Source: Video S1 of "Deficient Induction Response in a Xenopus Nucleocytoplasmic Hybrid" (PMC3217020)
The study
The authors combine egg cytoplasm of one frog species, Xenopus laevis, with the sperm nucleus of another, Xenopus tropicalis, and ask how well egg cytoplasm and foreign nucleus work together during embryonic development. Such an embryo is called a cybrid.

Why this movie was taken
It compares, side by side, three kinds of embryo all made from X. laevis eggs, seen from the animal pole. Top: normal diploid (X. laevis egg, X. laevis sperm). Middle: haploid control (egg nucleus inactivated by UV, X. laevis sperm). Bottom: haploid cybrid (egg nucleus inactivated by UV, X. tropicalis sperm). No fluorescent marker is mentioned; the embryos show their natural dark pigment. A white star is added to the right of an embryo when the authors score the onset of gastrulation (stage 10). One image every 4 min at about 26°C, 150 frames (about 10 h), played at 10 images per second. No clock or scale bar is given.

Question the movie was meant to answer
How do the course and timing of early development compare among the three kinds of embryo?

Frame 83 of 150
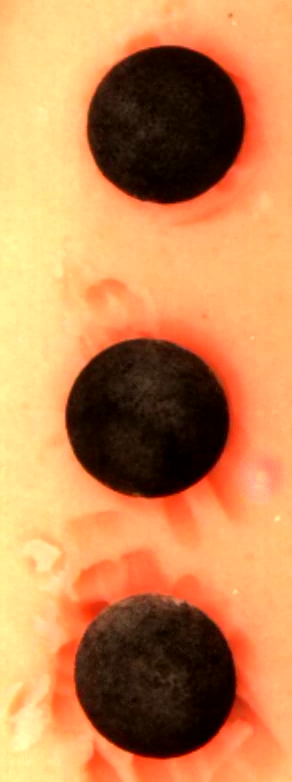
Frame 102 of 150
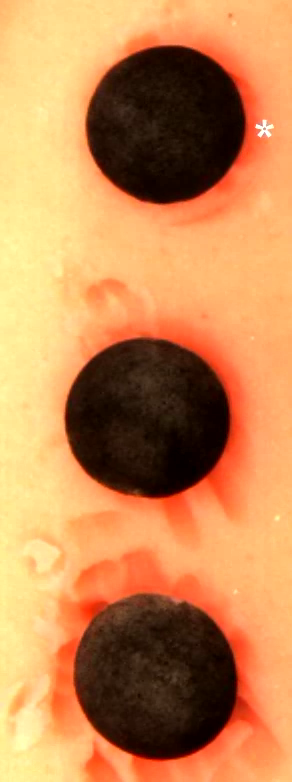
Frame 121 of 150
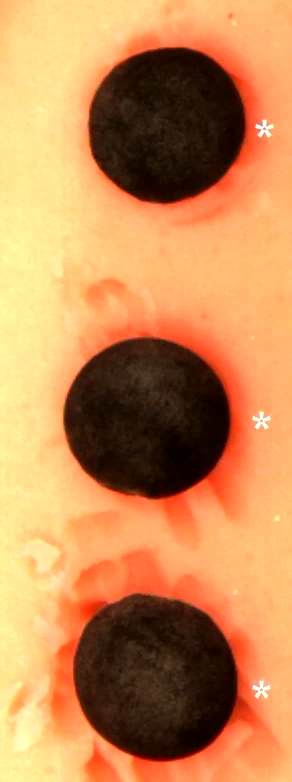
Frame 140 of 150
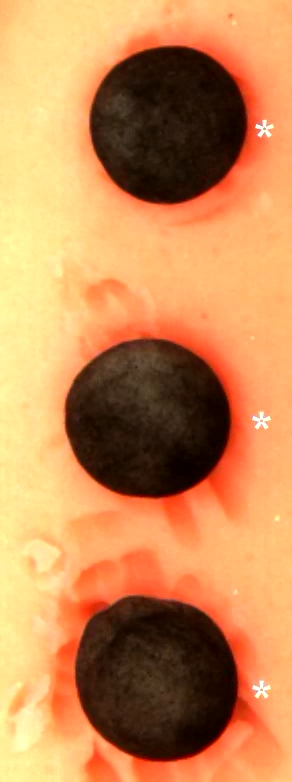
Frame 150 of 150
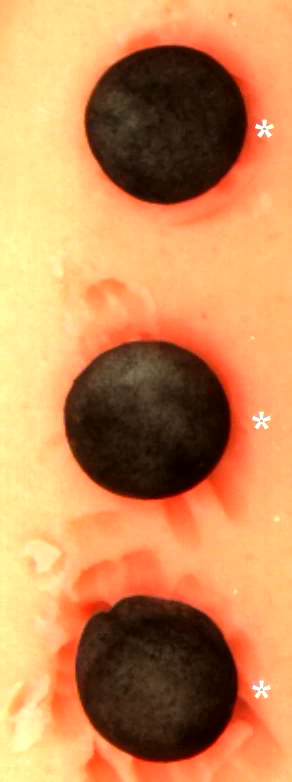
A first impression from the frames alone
The cybrid becomes angular soon after stage 10, then folds along an arc ending in a marginal notch. Seen: within about 30 min of its star at frame 108 the cybrid's round outline becomes faceted. A shoulder forms from about frame 131. By frames 140-150 a dark curved crease runs inside the margin and ends in a sharp notch. The haploid control, starred at the same frame, stays nearly round. Known from the companion vegetal film: cybrids form deep grooves and do not close the blastopore. Inference: the arc may be the animal-side sign of tissue buckling because cap spreading is not matched by involution. Serious alternative: the notch forms right beside a fixed dark mark in the surroundings, visible long before the fold, so contact with the substrate could have shaped it.

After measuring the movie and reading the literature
Mismatched frog embryo notches late in gastrulation
In one film, the single frog embryo with another species' nucleus develops a small notch about two hours after gastrulation starts, probably another view of its already reported gastrulation failure, while the dark arc beside the notch is largely older pigment and the bed of the dish may have placed the notch.

The tests that would decide this, several cybrids in smooth dishes and a section through the crease, cannot be made from the films. Two tests that could be made went against the fold.

The cybrid, with X. laevis egg cytoplasm and an X. tropicalis nucleus, begins gastrulation with its haploid control and then fails to close its blastopore. Video S1 shows one embryo of each kind from the animal side.

A notch is real. In the cybrid a shoulder appears at about frames 131-136 and a cleft at 140-150, roughly 90-165 min after the star. At frame 150 the outline is concave at 123 deg (-1.69 in units of 1/radius), while haploid and diploid minima are +0.24 and +0.36. It is a dip of about 4 px in a radius of 81. It occurs in 1 of 1 cybrid and 0 of 2 controls. The outline is not otherwise a clean marker: the cybrid had an irregular edge before stage 10, and the haploid a passing dent around frame 115.

The other parts weaken. The cybrid is not specially angular from frame 115, and the diploid also deforms after its star. The dark arc is not a demonstrated fold. A band just as deep was present at frames 84-112 (about 25 grey levels at 90 deg, against 28 at frame 148), moved outward with the slide, faded to 13 at frame 128 and then deepened again. When the same tracking rule was applied to all embryos, newly dark patches were 2 of 24 in the cybrid and 4 of 24 in each control. The arc is therefore mostly carried pigment, with a late crease along it possible.

The cap movement differs: 26 px one way, then a stop at frame 134, where haploid and diploid turn back. With one embryo each, and rolling possible, this is description only.

In Video S2, 2 of 2 cybrids develop grooves and notches and 4 of 4 controls do not, by eye. These mostly bound the yolk plug, so they support a shape failure in cybrids, not the same structure.

I therefore read the notch as a further view of the reported failure (about 50%), with contact at the fixed mark beside it the main rival (about 30%). Buckling from cap spreading without involution is untested. The paper reports the failure and shows deformed cybrids; related mechanics are in print. Little new remains.

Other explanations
1. Substrate contact made or placed the notch: about 30%. For: the red mark is fixed, seen from frame 20, and its tip meets the notch at f150. Against: the edge lay near it for hours with no cleft. Cannot be tested with one position.

2. The arc is pigment, no fold: about 70% for the arc, as above. For: equal band depth at f84-112; control patches darken as often. Against: the dip deepens again after f128.

3. Edge or sagging of the blastocoel roof rather than compressive buckling: possible anatomy of any real crease, about 20%. No section.

4. A dying embryo: about 10%. For: 28% of cybrids died between stages 9 and 13 (Table 1); one S2 cybrid turns pale and smooth by f120. Against: no lysis here by f150.

5. Rolling of the whole embryo explains the slide and moving band. Possible in all three; does not by itself make a notch.

Rivals 2, 3 and 5 concern the arc or slide and overlap with the notch explanations, so figures do not sum to 100%.

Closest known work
PMC3217020 (source; passages and figures opened): same cybrids, same failure, seen vegetally. What is left as new is only a late marginal notch seen from the animal side in one embryo.

PMC9064293 (passages opened): closure needs vegetal rotation, convergent thickening, convergent extension and epiboly together; failure of extension can delay or stop it. Same mechanical idea; no cybrid, no cap crease.

PMC5896886 (passages opened): mechanical link between cap and blastopore; cites Eagleson 2015 (not opened), where perturbed epiboly blocks closure, the opposite direction.

PMC406404 opened, short synopsis without a match. PMC12715262 and PMC7987989: search openings only. Ten searches, titles and abstracts only, found no description of this crease.

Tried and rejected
Rejected: special faceting of the cybrid from f115; the arc as a newly formed fold, including my first reading of patch darkening at chosen angles. My inference that the crease is in animal-hemisphere tissue now applies only to the dark band, not to a proven fold.

Methods dropped: green-channel segmentation; first flow script (failed); flow, kymographs and polar plots of a check, whose centres were about 30 px too low (its curvature values use the correct outline centroid); S2 outline measures, which confuse dark tissue with background. Convexity deficit rises only slightly with the notch. Some control tracks in a check had poor round trips (up to 10.8 px), so its counts are approximate. Star frame 108 in the first report is first visible at 109.

